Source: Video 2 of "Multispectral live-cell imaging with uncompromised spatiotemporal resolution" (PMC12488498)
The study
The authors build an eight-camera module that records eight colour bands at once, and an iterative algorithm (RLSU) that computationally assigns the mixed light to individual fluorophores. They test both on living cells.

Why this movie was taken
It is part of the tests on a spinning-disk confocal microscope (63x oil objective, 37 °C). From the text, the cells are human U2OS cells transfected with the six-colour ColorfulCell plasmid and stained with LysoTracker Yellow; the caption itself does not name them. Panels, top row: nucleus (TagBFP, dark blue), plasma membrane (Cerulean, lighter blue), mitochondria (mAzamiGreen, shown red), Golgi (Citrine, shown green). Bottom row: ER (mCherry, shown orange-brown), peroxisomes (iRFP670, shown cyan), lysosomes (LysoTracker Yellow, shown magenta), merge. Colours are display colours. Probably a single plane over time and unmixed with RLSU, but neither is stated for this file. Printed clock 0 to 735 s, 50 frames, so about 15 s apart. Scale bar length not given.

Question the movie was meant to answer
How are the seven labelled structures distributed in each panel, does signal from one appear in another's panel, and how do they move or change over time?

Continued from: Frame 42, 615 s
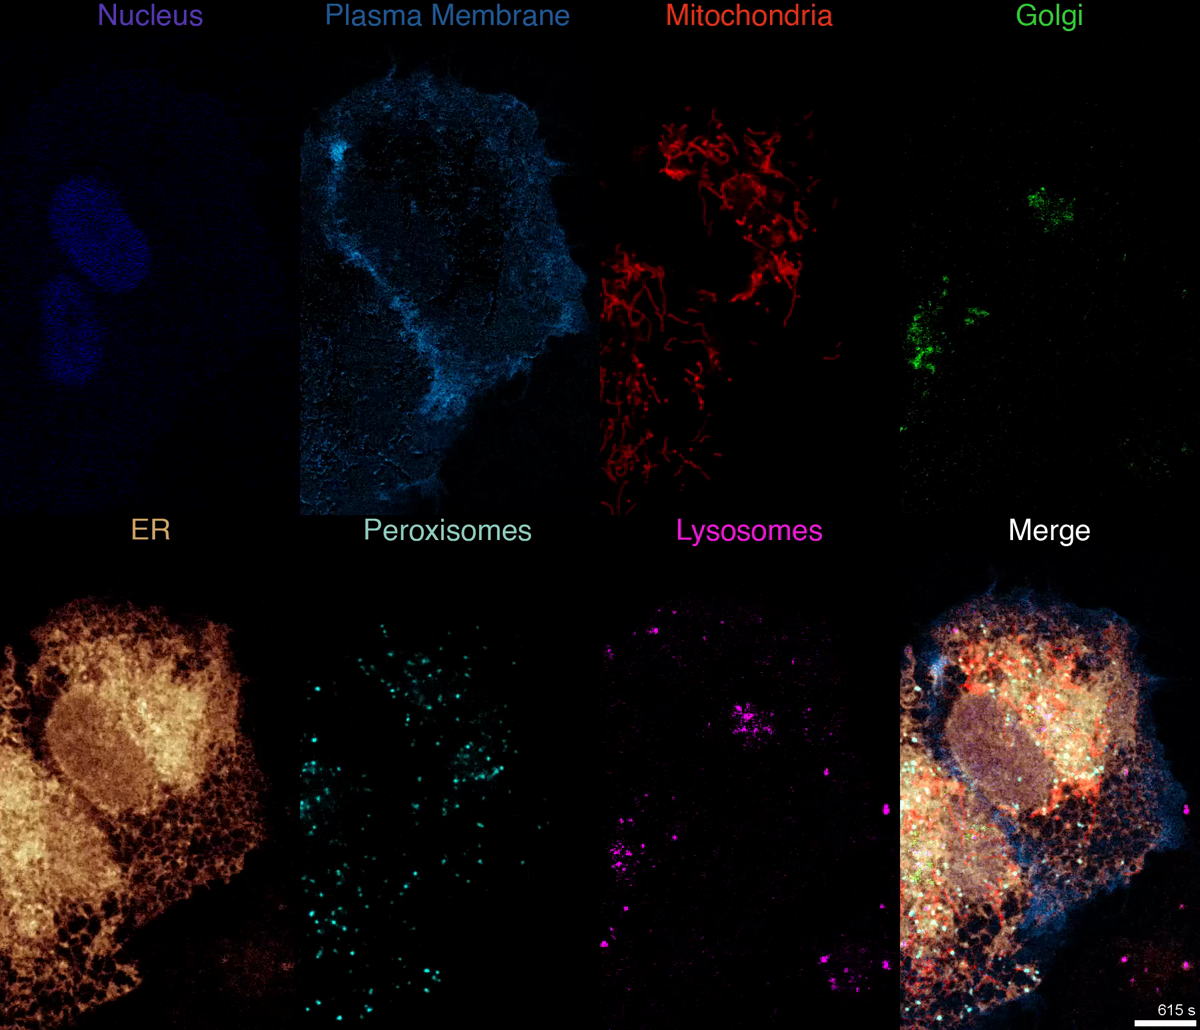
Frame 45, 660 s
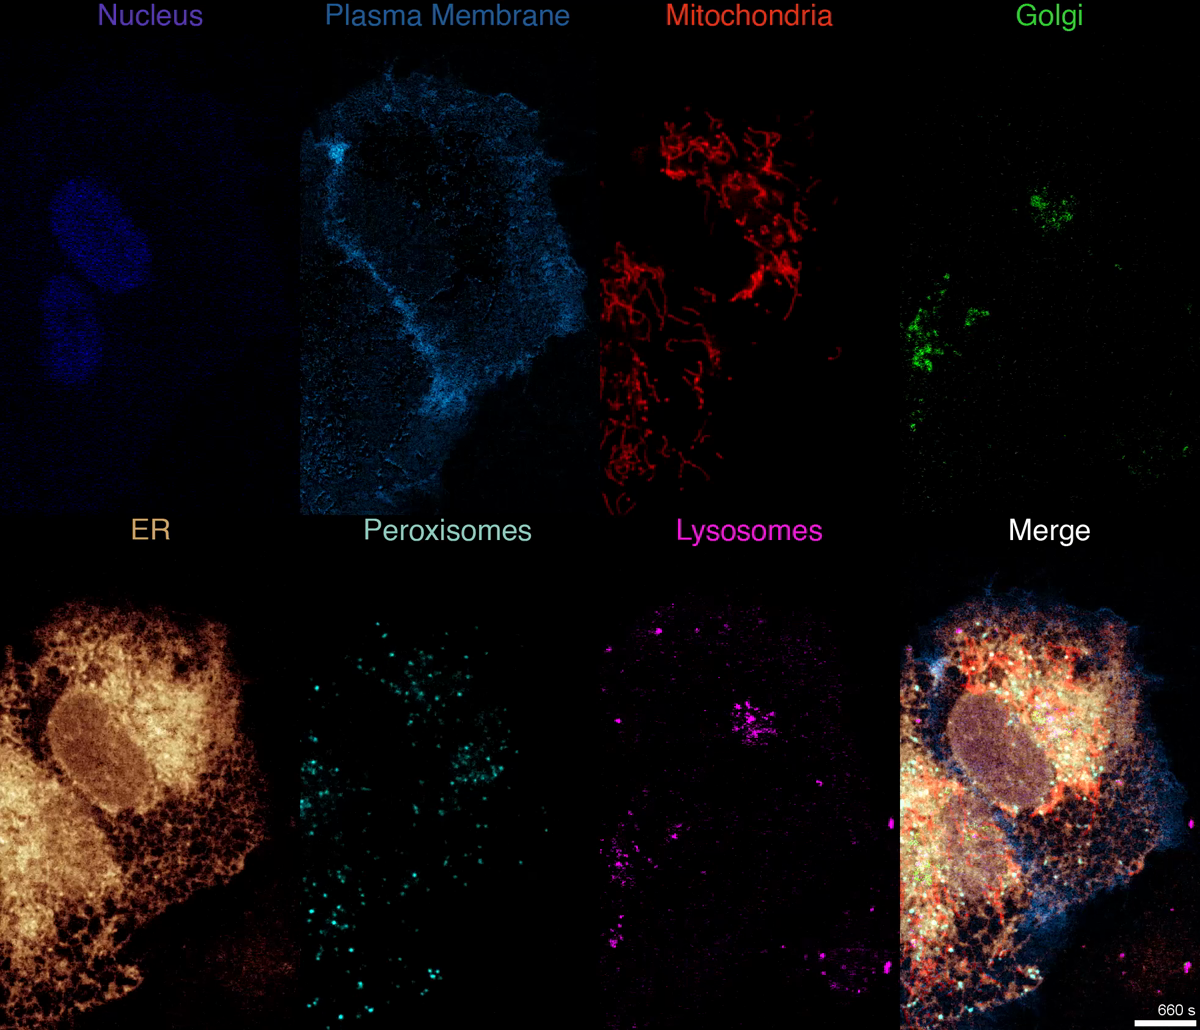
Lysosomes remain the most mobile compartment, making small, independent moves. In the upper cell, the lysosome near the margin stays almost still until 630 s, then shifts by about a tenth of a nuclear length, as a brief motor pull might cause. In the neighbour, one LysoTracker punctum drifts steadily along the upper cell's margin over a similar distance, while another makes its move mainly between 630 and 645 s. Unequal timing argues against whole-field drift and favours separate transport events.

The margin lysosome's LysoTracker looks weaker at 660 s, while a small Citrine spot sits at its position. Citrine was nearly as strong there at 630 s when LysoTracker was bright, so the dimming is not simply light moved to the Golgi panel; a small focus or shape change could do it.

The gap in the upper cell's isolated mitochondrion closes by 645 s and it is a continuous hook at 660 s, so the break was not a completed fission. LysoTracker over both Golgi areas and mAzamiGreen in both cells' mitochondria brighten together; because ER signal hardly changes, a focus or assignment shift is as likely as biology. The upper-edge spikes persist without cell advance, and nuclei and Golgi remain anchored.

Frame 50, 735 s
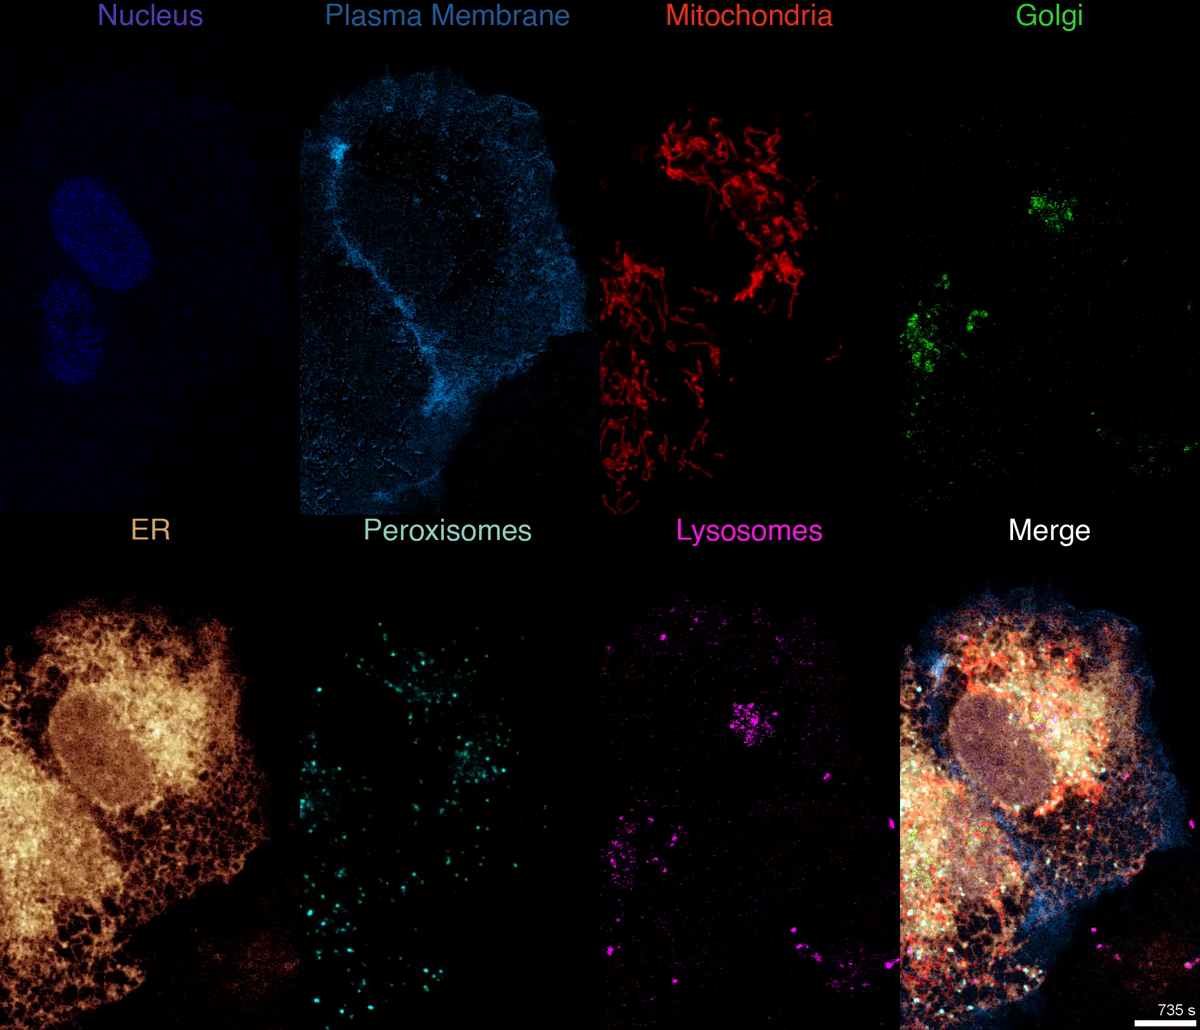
Lysosomes make the fastest moves of this last interval, and in both directions. In the neighbour, a LysoTracker punctum that is probably the same organelle throughout runs about 0.6 of a nuclear length toward the lower cell's margin between 660 and 690 s, then nearly stops. A second punctum lies near the lower cell's tip at 675 s, then moves back inward by about a quarter of a nuclear length, ending close to the first by 735 s. Run-and-pause and opposite courses suggest kinesin and dynein on microtubules. Faint Citrine and mCherry spots appear at the new positions, strengthening the case for leak into those panels.

The upper cell's margin lysosome jumps about a fifth of a nuclear length by 690 s, then returns more slowly almost to its start, again fitting opposing motors. Its LysoTracker signal recovers, so the dimness at 660 s was not lasting dye loss.

LysoTracker over both Golgi areas ends nearly three times brighter than at 0 s, with Citrine about unchanged. The isolated mitochondrion is again a rod with a small outer spot across a gap. The upper-edge spikes are less evident at 735 s, having retracted or left the plane. Nuclei, Golgi clusters and the cell border still hold their places, so organelle traffic continues within a stable cell layout.

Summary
In these cells the ER, Golgi, lysosomes, mitochondria and peroxisomes form one traffic and metabolic system, and organelles move within a stable cell layout. Nuclei, Golgi clusters and the cell-cell border hold their places from 0 to 735 s. Lysosomes move most: one in the upper cell travels nearly half a nuclear length outward in two runs (135-195 s), then stays near the margin, reversing repeatedly, with a brief outward-and-back excursion after 660 s. In the poorly labelled neighbour, a pair separates (mainly 450-465 s) and another punctum makes a fast run (660-690 s) while a second returns the opposite way. Run-and-pause motion and reversals suggest kinesin and dynein on microtubules, which are not labelled. Lysosomes are known to bind both motors through ARL8 (PMC9452499).

LysoTracker rises nearly threefold over both Golgi areas, with Citrine about unchanged. Mitochondria bend, coil and stretch. One extends along an existing ER strand (435-495 s) and draws back slightly by 615 s, but no fusion or completed fission can be traced. The peripheral ER continually reshapes meshes of similar size. Thin membrane spikes come and go without cell advance.

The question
The movie answers it partly. Distribution is clear at 0 s and still at 735 s: oval nuclei, a membrane-rich border, tubular mitochondria, juxtanuclear Golgi, a dense-to-reticular ER, scattered peroxisomes, and clustered plus peripheral lysosomes. Movement is clear too, especially for lysosomes at 210, 405 and 735 s.

Separation is good for most pattern-level comparisons but incomplete in places. Most bright peripheral LysoTracker puncta carry weak Citrine and mCherry spots, which travel with moving puncta, so leak into the Golgi and ER panels is likely; mCherry retained in lysosomes is an alternative for the latter. mCherry is also raised at peroxisomes, which could be ER contact or leak. A mitochondrion leaves a paired dark and bright line in the Cerulean panel. LysoTracker-Citrine overlap at the Golgi stays ambiguous, and mCherry over nuclei may be real ER or residual signal. Single-label controls are not shown.

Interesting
1. The upper cell's margin lysosome runs outward, then stays within a small zone for about nine minutes, reversing repeatedly. It could be loosely held by an ER contact or by opposing motors. I am confident of the motion, not of the cause. Faster imaging with labelled microtubules, plus kinesin-1 or dynein inhibition, would test it.

2. LysoTracker brightens steadily in both cells and the neighbour, and bright puncta become several times more numerous, while ER and nuclear signals stay nearly level. Dye uptake is the simplest reading; a light-stress response or changing signal assignment is possible, and late mitochondrial brightening suggests focus may add to it. I am confident of the rise, not of its cause. Varying light dose and staining time, omitting LysoTracker and taking z-stacks would separate these.

3. An isolated mitochondrion near the upper cell's margin coils from a rod into a compact loop (135-240 s), stays coiled to 345 s and springs open by 360 s. From 540 s a gap opens near its outer end, closes at 645 s and is back by 735 s. The coiling is clear; whether the gap is a constriction or loss of focus is not. Fast volumetric imaging with labelled Drp1 would decide.

